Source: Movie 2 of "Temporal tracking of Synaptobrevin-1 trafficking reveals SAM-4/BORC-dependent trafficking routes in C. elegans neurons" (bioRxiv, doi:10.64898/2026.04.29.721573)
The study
The authors use the RUSH system in touch receptor neurons of living worms. SNB-1, a synaptic vesicle protein, carries a streptavidin-binding peptide and eGFP; a streptavidin-KDEL hook is designed to hold it in the endoplasmic reticulum (ER) until worms are fed biotin. They then follow where SNB-1 goes over time.

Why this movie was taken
It is the before-biotin condition for the cell-body experiments. It shows the cell body of a PLM touch neuron in a wild-type, anaesthetised L4 larva raised without biotin. Green is SNB-1::SBP::eGFP; magenta is the lysosomal protein CTNS-1::mCherry. Single merged panel, spinning-disk confocal, the two colours taken one after the other at 3.2 frames per second; playback 10 frames per second. The file has 62 frames and no printed clock. Scale bar 5 µm.

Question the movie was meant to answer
Before biotin is given, how are SNB-1 and CTNS-1 distributed in the cell body, does either signal move, and how do the two relate to each other?

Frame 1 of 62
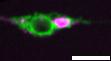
A PLM touch neuron makes SNB-1, a tail-anchored vesicle protein, at its ER. SNB-1 normally leaves through the Golgi and enters carriers bound for the axon's synapses. In wild-type PLM neurons, transmembrane vesicle proteins also share some carriers with CTNS-1; these SV-lysosomes are proposed to be a post-Golgi sorting intermediate and stay near the cell body [PMC11081264]. Shared membrane with CTNS-1 therefore need not mean degradation. Here the streptavidin-KDEL hook should hold SNB-1 in the ER until biotin competes it off, so this biotin-free cell tests how tight the hold is and whether any SNB-1 already reaches CTNS-1 compartments.

The neuron looks largely in the retained state. SNB-1 rings the dark nucleus, as expected for nuclear envelope and perinuclear ER, and continues as a meshwork into the tapering cytoplasm on one side and faintly toward the process on the other. CTNS-1, a lysosomal membrane cystine transporter, is concentrated in one compartment about 2 µm wide pressed against the nucleus, probably a large lysosome or a tight cluster that this resolution cannot separate; a faint CTNS-1 tail leads from it toward the process. SNB-1 forms a rim around this compartment, with much less over its core; ER wrapped closely around a lysosome would look the same as SNB-1 in its membrane. A small spot at the opposite end of the cell body also carries both signals, so a little SNB-1 may have escaped the hook. Movement cannot be judged yet.

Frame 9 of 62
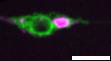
The neuron keeps SNB-1 in its nuclear envelope and ER over these roughly 2.5 s, and no carrier visibly buds off or travels into either process. Motor-driven vesicles in these axons typically move at around 1 µm/s, so one bright enough to detect should have shifted by a couple of micrometres. The faint SNB-1 strand beyond the CTNS-1 compartment also stays in place, more like an ER extension than a stream of vesicles. A steady pattern does not mean frozen molecules, since hooked SNB-1 could still diffuse within the ER membrane unseen.

The large CTNS-1 compartment stays docked beside the nucleus, and its slight displacement is shared with the whole cell. The small spot carrying both signals at the far end also persists, which makes a chance crossing of two moving organelles unlikely. It could be a lysosome-related compartment holding a little escaped SNB-1, or a lysosome lying against ER.

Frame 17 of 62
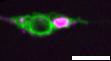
The hook still holds: for another 2.5 s SNB-1 stays in the nuclear envelope and ER meshwork, and no carrier can be followed leaving the cell body. The brightest SNB-1 patch, in the cleft between the nucleus and the large CTNS-1 compartment, also stays put. It is probably ER folded or crowded into that narrow space, although SNB-1 gathered at an ER exit site or nearby Golgi would look similar without a marker. Golgi is a realistic alternative, because the Golgi marker MAN-II lies at the poles of the nucleus in another PLM cell from this study, imaged after biotin.

The main change is in CTNS-1. The faint tail on the process side of the large compartment shortens by 0.1–0.2 µm within about half a second and gathers into a rounder structure beside the compartment. A short lysosomal tubule drawing in would look like this, as would a small lysosome turning or shifting in depth. A weak CTNS-1 spot at the cell's lower margin, near the double-labelled one, keeps its place and shows little SNB-1, so the two signals do not overlap in every CTNS-1 structure. That fits either a few lysosomes receiving escaped SNB-1 or only some lying against ER.

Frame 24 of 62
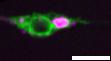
The neuron stays in its retained state for another 2 s or so. SNB-1 still outlines the nucleus and fills the neighbouring ER, and no carrier can be followed into either process. The upper nuclear envelope brightens and dims between frames without a lasting trend, so this is not evidence of SNB-1 leaving it. The SNB-1 patch between nucleus and large CTNS-1 compartment has now persisted for about 7 s, which argues against a passing vesicle. It does not separate crowded ER from an exit site or Golgi, because those can also stay put for this long.

The small CTNS-1 structure that gathered from the tail beside the large compartment stays put and becomes brighter and more compact. CTNS-1 membrane may still be condensing there, or the structure may be coming into focus. Its outline now stands out from the large compartment, but it was already there, so I would not call this fission. It is probably a separate small lysosome or a bulge of the large one. It shows little SNB-1 of its own, another sign that CTNS-1 compartments do not all carry both signals.

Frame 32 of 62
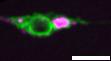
The neuron still holds SNB-1 in its ER, about 10 s into the recording. The nuclear envelope, the patch in the cleft and the strand toward the process all keep their places, and no carrier can be followed out of the cell body.

The clearest change is in the compartment carrying both signals at the far end. At about 8 s it shifts away from the nucleus over two or three frames, briefly by about 0.2 µm, and settles about 0.1 µm from where it was. The nucleus and large CTNS-1 compartment do not shift with it, so whole-cell drift explains this poorly. Its CTNS-1 peak also becomes about a quarter brighter while its SNB-1 hardly changes. A small lysosome moving into better focus could do this; SNB-1 loading is not seen. The overlap itself still allows escaped SNB-1 in a lysosome-related compartment or a lysosome tethered to ER. So short a displacement looks more like tethered jiggling than motor-driven transport. The weaker CTNS-1 spot at the lower margin keeps its place and still shows little SNB-1.

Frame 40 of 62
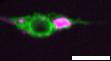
The large lysosomal compartment reshapes while SNB-1 stays in the ER. Over about 1.5 s, the small CTNS-1 structure on its process side loses its separate outline, and the large compartment's nearby end changes from blunt to pointed, extending roughly 0.2 µm toward where it lay. CTNS-1 at the structure's former site falls almost to the level of its surroundings. A separate lysosome may have docked or fused, or a bulge may have been drawn in. Overlap in depth or a focus change would look similar, and no mixing of contents is resolved. The SNB-1 rim follows the new outline of that end and is no brighter than before, so SNB-1 is not visibly accumulating there.

The double-labelled spot at the far end moves back toward the nucleus by about 0.1 µm, to where it sat before its shift. The earlier displacement was therefore reversible, which supports tethered jiggling over directed transport. The nuclear envelope and the SNB-1 patch in the cleft persist, and no SNB-1 carrier can be followed into a process. Lysosomal membranes can therefore rearrange without any visible SNB-1 release.

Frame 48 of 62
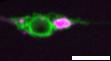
The neuron still holds SNB-1 in its ER about 15 s into the recording. The nuclear envelope, the patch in the cleft and the strand toward the process all persist, and no carrier can be followed out. The mesh at the far end looks more broken up in the latest frame, more likely a small focus shift or ER rearrangement than budding, since no fragment moves away.

The large CTNS-1 compartment keeps its pointed process-side end, and the small neighbouring structure has not reappeared. The change therefore outlasts frame-to-frame flicker, but docking, fusion and overlap in depth remain possible. Its outline becomes more diamond-shaped, and SNB-1 keeps a rim of steady brightness around the CTNS-1-dominated core, including at the new tip. The rim has adapted to the new shape, as either closely wrapped ER or the lysosomal membrane itself would. Its steadiness gives no sign of delivery.

The double-labelled spot at the far end stays nearly still, as expected for a tethered organelle.

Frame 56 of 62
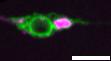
The neuron is still in its retained state at about 17 s. SNB-1 keeps outlining the nucleus and filling the cleft patch, whose brightness fluctuates without a lasting gain or loss. A small SNB-1 loop above the cleft also persists, probably an ER tubule ring or ER wrapped around an unlabelled organelle. No SNB-1 carrier can be followed into either process.

The large CTNS-1 compartment keeps its reach toward the process, but that end becomes a little fuller and less pointed. The small neighbouring structure does not separate again, so its docking or merger, if real, has held for several seconds; overlap in depth is still possible.

The double-labelled spot slips about 0.1 µm away from the nucleus again, close to the position of its earlier excursion. An organelle on a short tether could move back and forth like this. It also looks stretched along the cell's axis in several frames of this interval, most clearly when it is dimmest. It may be changing shape or partly overlapping a faint neighbour; no second spot separates, so I would not call it a split. The process on that side carries a faint, continuous CTNS-1 haze with no distinct moving spot, perhaps CTNS-1 spread in membrane or out-of-focus organelles.

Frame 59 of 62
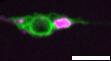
The neuron stays in its retained state at about 18 s, with SNB-1 in the nuclear envelope, the cleft patch and the strand beside the large CTNS-1 compartment, and no carrier that can be followed into either process. The upper nuclear envelope looks slightly softer in the last two frames, but no more than in its earlier fluctuations. The nucleus itself shifts by about 0.06 µm in the latest frame, so slight tissue movement is a more likely cause than SNB-1 leaving one side, since the envelope is continuous with the rest of the ER and no fragment moves away.

The double-labelled spot at the far end becomes bright again within one frame and keeps its place, so its earlier dimming was not a lasting loss of cargo. It now looks more CTNS-1-dominated, yet SNB-1 is still slightly higher at the spot than beside it along the cell's axis and forms no resolved ring around it. A small lysosome touching ER and one holding a little escaped SNB-1 both fit. The large CTNS-1 compartment stays docked, and its small neighbour has not reappeared.

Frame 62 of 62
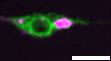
The neuron ends the recording, at about 19 s, with SNB-1 still in its ER and no carrier that can be followed into either process. The upper nuclear envelope and the mesh beside the nucleus stay within the range they have shown all along, so the ER store is not visibly draining.

The double-labelled spot keeps its place, but its balance swings from CTNS-1-dominated to paler within one frame, as it has done before; one such swing is not evidence of cargo arriving. Over the whole recording its CTNS-1 brightens by about a third, mostly since its first shift at 8 s, whereas its SNB-1 shows no gain. The spot is therefore not visibly accumulating SNB-1; escaped SNB-1 and close ER contact remain equally open. The weaker CTNS-1 spot at the lower margin persists with little SNB-1. The large CTNS-1 compartment stays docked, its process-side end slightly more pointed again, so that tip probably flexes.

Before biotin, then, most visible SNB-1 is retained and separate from the CTNS-1 cores, with overlap limited to borders and one spot. Both signals only jiggle or reshape locally, although 19 s could miss slow or faint leakage.

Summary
The PLM neuron inserts SNB-1, a tail-anchored protein, into ER membrane. It normally leaves through the Golgi for synapses, and in wild-type PLM some transmembrane vesicle proteins share carriers with CTNS-1, a proposed post-Golgi sorting intermediate [PMC11081264]. Here the streptavidin-KDEL hook should block exit until biotin arrives. Throughout the roughly 19 s recording, SNB-1 stays in the nuclear envelope, a perinuclear meshwork, a bright patch between the nucleus and the large CTNS-1 compartment, and a strand toward one process. No SNB-1 carrier can be followed out of the cell body. In another cell of this study, 20 min after biotin, a carrier moving away along a process at about 0.8 µm/s is visible with the same frame rate.

The large CTNS-1 compartment, about 2 µm wide, stays docked beside the nucleus, although its centre shifts about 0.2 µm toward the process over the recording. SNB-1 rims it throughout. At about 4 s a faint CTNS-1 tail on its process side shortens and gathers into a small structure, which brightens. Between about 10.5 and 12 s this structure loses its separate outline as the compartment's tip extends roughly 0.2 µm toward it. It does not reappear, so docking, fusion or retraction is possible, but so is overlap in depth. A small double-labelled spot at the opposite end shifts away from the nucleus at about 8 s, settles about 0.1 µm away, returns by about 12 s and slips out again at about 16 s, as a tethered organelle would.

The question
The movie answers this partly. Distribution is clear: SNB-1 has an ER-like pattern, whereas CTNS-1 occupies one large compartment and a few small spots (frames 1, 17 and 62), although no ER marker confirms the identity. Movement is limited to jiggling and local reshaping, with no visible export (frames 1–62; tail shortening frames 12–14, loss of the small structure frames 35–40).

The signals are largely separate. They overlap at the large compartment's border and in one far-end spot, while the weak lower-margin spot shows little SNB-1 (frames 17, 40 and 62). At the far-end spot SNB-1 is only modestly above the neighbouring mesh, and video compression could blend in some of that. It does not increase, although CTNS-1 there brightens by about a third. Resolution and sequential colour capture cannot separate ER contact from SNB-1 in lysosomal membrane. One cell over 19 s cannot exclude slow or faint leakage.

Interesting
1. The small CTNS-1 structure forms from a tail and then seems to join the large compartment (tail in frames 1–12, compact in frames 24–35, absent in frames 40–62). This could be a lysosomal tubule drawn in, or lysosome docking or fusion, all without SNB-1 release. Confidence is moderate that it changes shape, low for fusion. Fast volumetric imaging, with photoactivation of CTNS-1 in one structure, would test membrane mixing.

2. CTNS-1 structures differ in SNB-1: the far-end spot carries some, while the lower-margin spot shows little. Some lysosome-related compartments may receive escaped SNB-1, or only some may touch ER. I am fairly sure of the difference in appearance but not of its cause. An ER marker with super-resolution or correlative electron microscopy would help, as would a non-binding SNB-1 control and a RAB-7 marker.

3. A dark-centred SNB-1 loop, roughly 1 µm across between its bright sides, lies above the cleft. Its dark centre is present throughout, but its thin outer edge is clearest in the second half (frames 40, 56 and 62). It could be an ER tubule ring or ER wrapped around an unlabelled organelle. I am fairly confident that it persists, but its identity is a guess. Mitochondrial, Golgi and lipid-droplet markers, or electron microscopy, could identify it.

